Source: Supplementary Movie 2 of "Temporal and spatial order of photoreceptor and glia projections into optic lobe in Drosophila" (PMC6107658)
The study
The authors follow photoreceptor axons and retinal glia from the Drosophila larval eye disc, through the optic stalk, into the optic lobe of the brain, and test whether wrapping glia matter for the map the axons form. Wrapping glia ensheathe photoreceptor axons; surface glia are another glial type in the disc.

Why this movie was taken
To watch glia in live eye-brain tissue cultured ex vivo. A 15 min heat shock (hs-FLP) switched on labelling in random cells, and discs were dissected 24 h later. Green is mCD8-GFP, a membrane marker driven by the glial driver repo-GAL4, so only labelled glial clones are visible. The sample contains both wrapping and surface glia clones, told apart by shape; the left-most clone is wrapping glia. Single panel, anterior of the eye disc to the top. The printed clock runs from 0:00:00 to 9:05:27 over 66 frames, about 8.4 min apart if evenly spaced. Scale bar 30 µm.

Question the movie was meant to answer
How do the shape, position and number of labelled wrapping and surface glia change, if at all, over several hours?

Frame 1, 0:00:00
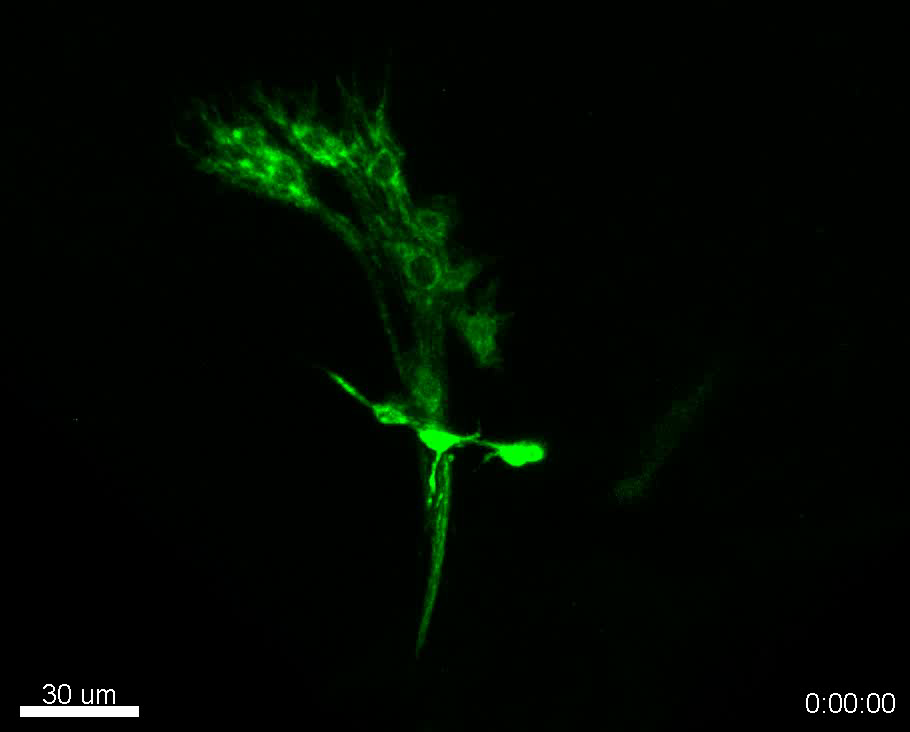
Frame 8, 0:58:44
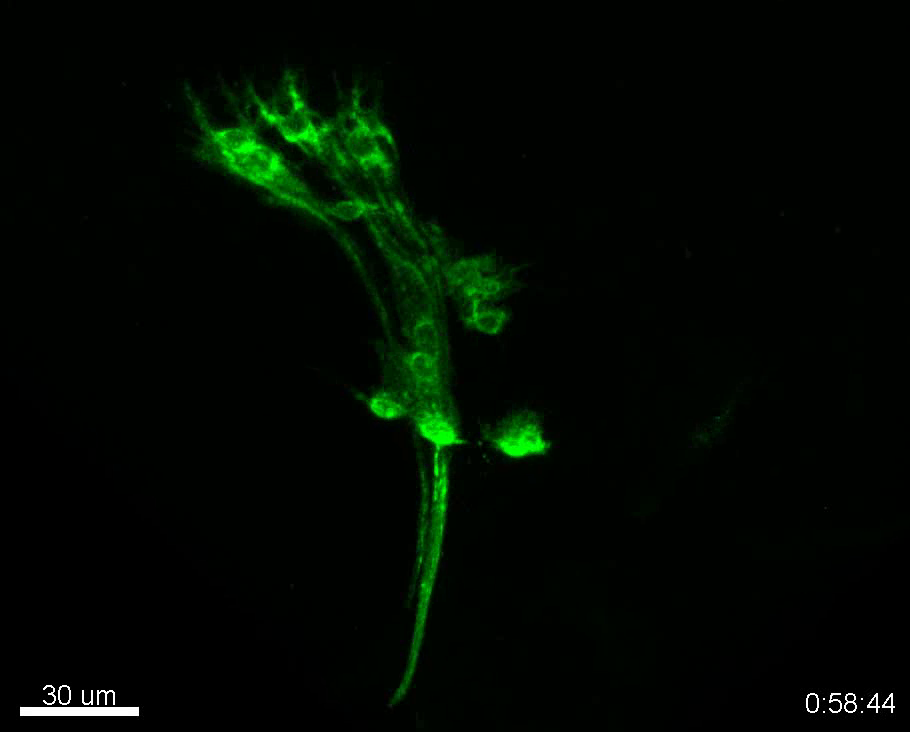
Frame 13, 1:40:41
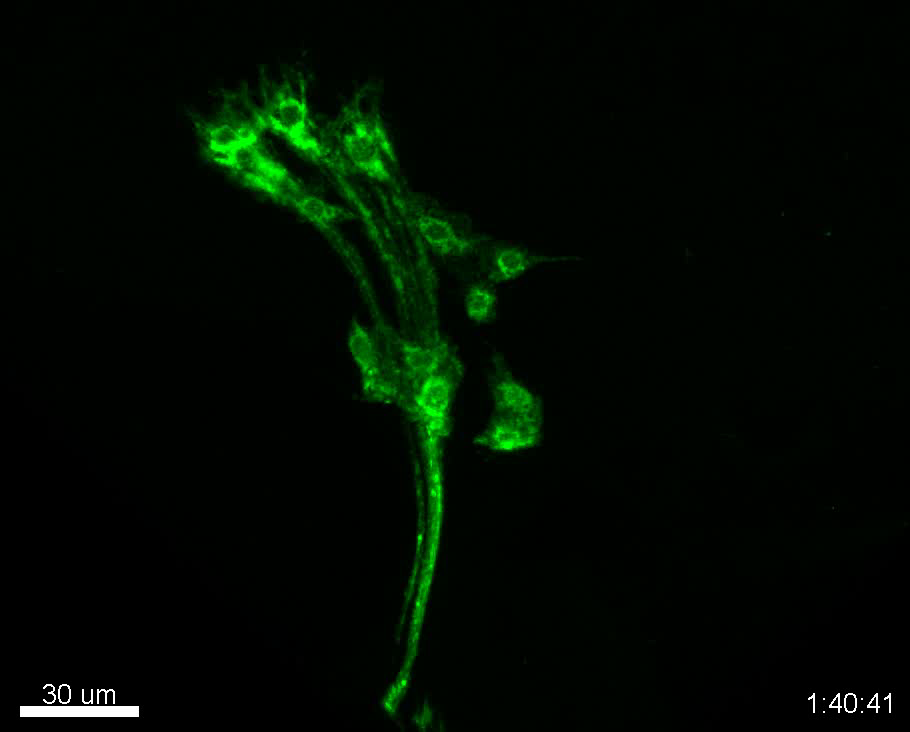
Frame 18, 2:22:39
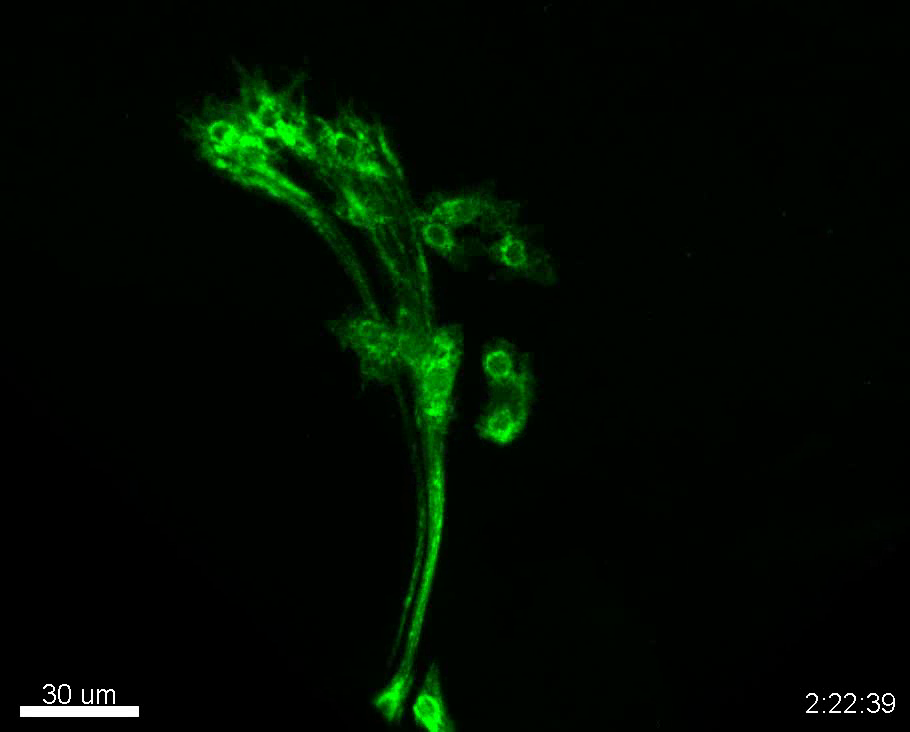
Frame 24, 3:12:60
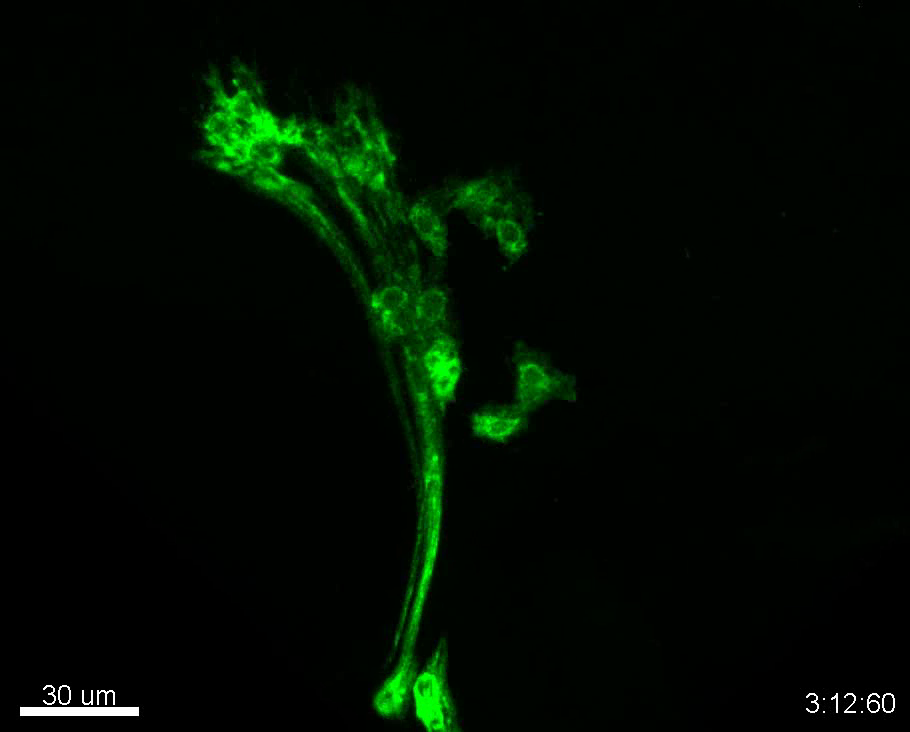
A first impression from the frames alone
Three separated glial groups show similar net anterior displacement over nine hours. Seen: despite rounding, reversals and partner exchange, each group ends roughly 40-50 µm further anterior by rough scale-bar estimate, and their relative order and spacing are broadly kept. The wrapping brush stays in place, which argues against whole-sample drift. Notes described local steps, not this shared net pace. Inference: the groups may follow a common moving cue, such as a front set by differentiating photoreceptors, or ride on an unlabelled shared substrate such as carpet glia. Contact cannot be the sole coordinator, because visible contacts are intermittent. Group membership is partly inferred.

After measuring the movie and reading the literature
Surface glia advance similar distances at different times
In one cultured fly eye disc, three clusters of support cells each move about 40-50 µm forward in nine hours, but one lags the other two by about 1.5 hours at its halfway point, so the similar totals do not show that one moving front or sheet sets their pace.

Two tests that would decide the mechanism cannot be run here: carpet glia and photoreceptors are unlabelled, and there is only one disc. What follows concerns motion.

The first reader saw three groups of labelled glia end about equally far forward while the wrapping brush stayed put, and proposed one moving cue or one unlabelled sheet.

The end-points hold up. The tract-edge group moved 49 µm anteriorly, the off-tract group 42 and the upper-right group 43. Seven of seven followed lineages end 36-53 µm further forward, though some links are inferred. Drift does not explain this: the lower tract and a speck are still, and the brush, although its edge fluctuates by several µm, has no shift of this size. The two tract nuclei I followed moved the other way, by about 19 and 28 µm.

A pace shared by all three does not hold up. The upper-right group is halfway at 3.1 h, the tract-edge group at 3.5 h and the off-tract group at 4.9 h. Independent nuclear readings gave 3.1, 3.5 and 4.8 h, with both off-tract lineages later than all five others. The off-tract group falls up to 17 µm behind and then partly catches up while the others stop. Some measurements do favour sharing: two groups stay within 8.4 µm of each other and co-vary, all three begin at similar speed, and all are nearly still at the end. So the equal totals overstate the coordination, but a common influence on two groups is possible.

Transport by the carpet sheet fits poorly. In the same laboratory's culture the carpet front advanced 21.7 µm in 7.5 h, about 26 µm over this movie. Here the groups went 41-49 µm, with spells near 10 µm/h. This compares different discs, and local flow is untested. A photoreceptor front could still give direction or a limit.

The plain account is migratory, dividing surface glia with a shared forward bias. The source legend says so for this movie, without rates or group comparison in the text read. The image of Supplementary Figure 5 could not be opened. The nearest paper I opened tracked surface glia mostly forward and wrapping-glia nuclei mostly backward. The paper's other movie has no glia and cannot test repetition.

What is left as new is modest: in one disc, one clone group of three runs late. Whether cells crawl independently or neighbours are coupled needs nuclear tracks with carpet and photoreceptor labels in several discs.

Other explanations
1. Carried by an advancing carpet-glia sheet. Against: published carpet front 21.7 µm in 7.5 h, 2.9 µm/h, about 26 µm over 9 h, versus 41-49 µm with 1.5 h means up to 10 µm/h and then near arrest; carpet nuclei hardly move. But that is a different disc, and a front speed is not a local sheet speed. Unlabelled here. Likelihood 7%.
2. Pace set by one travelling front of photoreceptor differentiation. For: glia follow and lag behind this front; A and C are similar. Against: B reaches halfway about 1.3-1.8 h later, and C is 90% done when B is halfway. The front is unlabelled; it may still give direction or a limit. As pacemaker 10%.
3. Regional tissue deformation. Against: lower tract and speck stay put and the brush has no sustained shift of this size; 2 of 2 followed tract nuclei go the other way, although WG nuclei moving in their own processes do not report tissue flow directly. Flow under B and C is not excluded. Likelihood 5%.
4. Contact-coupled advance of A and C. For: correlated velocities, membranes close or touching in frames 29-33. Against: one pair, A hand-read and interpolated, neighbours could share image motion. Likelihood 15%, compatible with the main account.

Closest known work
Nearest: PMC5042436 (opened), same laboratory and the culture method the source cites. All Repo+ nuclei tracked and plotted as displacement from origin; most go anterior, some backward; C527+ SG mostly forward and dividing, MZ97+ WG mostly posterior; carpet front 21.7 µm in 7.5 h. Same: direction, division, opposite WG nuclei. Left as new: only the comparison of timing between three separated clone groups, in one disc.
PMC7595039 (opened): SG migrate and divide; glial front 3-5 ommatidial rows behind photoreceptors, carpet front 1-2 rows behind the glial front; SG lie both sides of the carpet. No group pace in the passages read.
PMC6449730 (opened): carpet membrane extends at the pace of differentiation; carpet ablation lets glia overrun the front, i.e. carpet restrains them.
PMC5114015 (abstract only): collective glial migration in the wing.

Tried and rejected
Whole-sample drift: rejected by brush and lower-tract registration and the speck. Threshold dependence of B and C: small. Mask versus nuclear tracking of B and C: same order and nearly the same times. Near-duplicate frames: none flagged. Whole-tissue flow: unlikely, 2 of 2 followed tract nuclei move oppositely. Shared velocity fluctuation: only A-C beat the shift null, falling from 0.73 to 0.40-0.50 after detrending; A-B looked significant before detrending (0.31, null fraction 0.04) and not after. Limits: brush edge fluctuates by several µm; early saturation of the bright cells of A and B limits nuclear position; single projected panel, so depth is unseen.

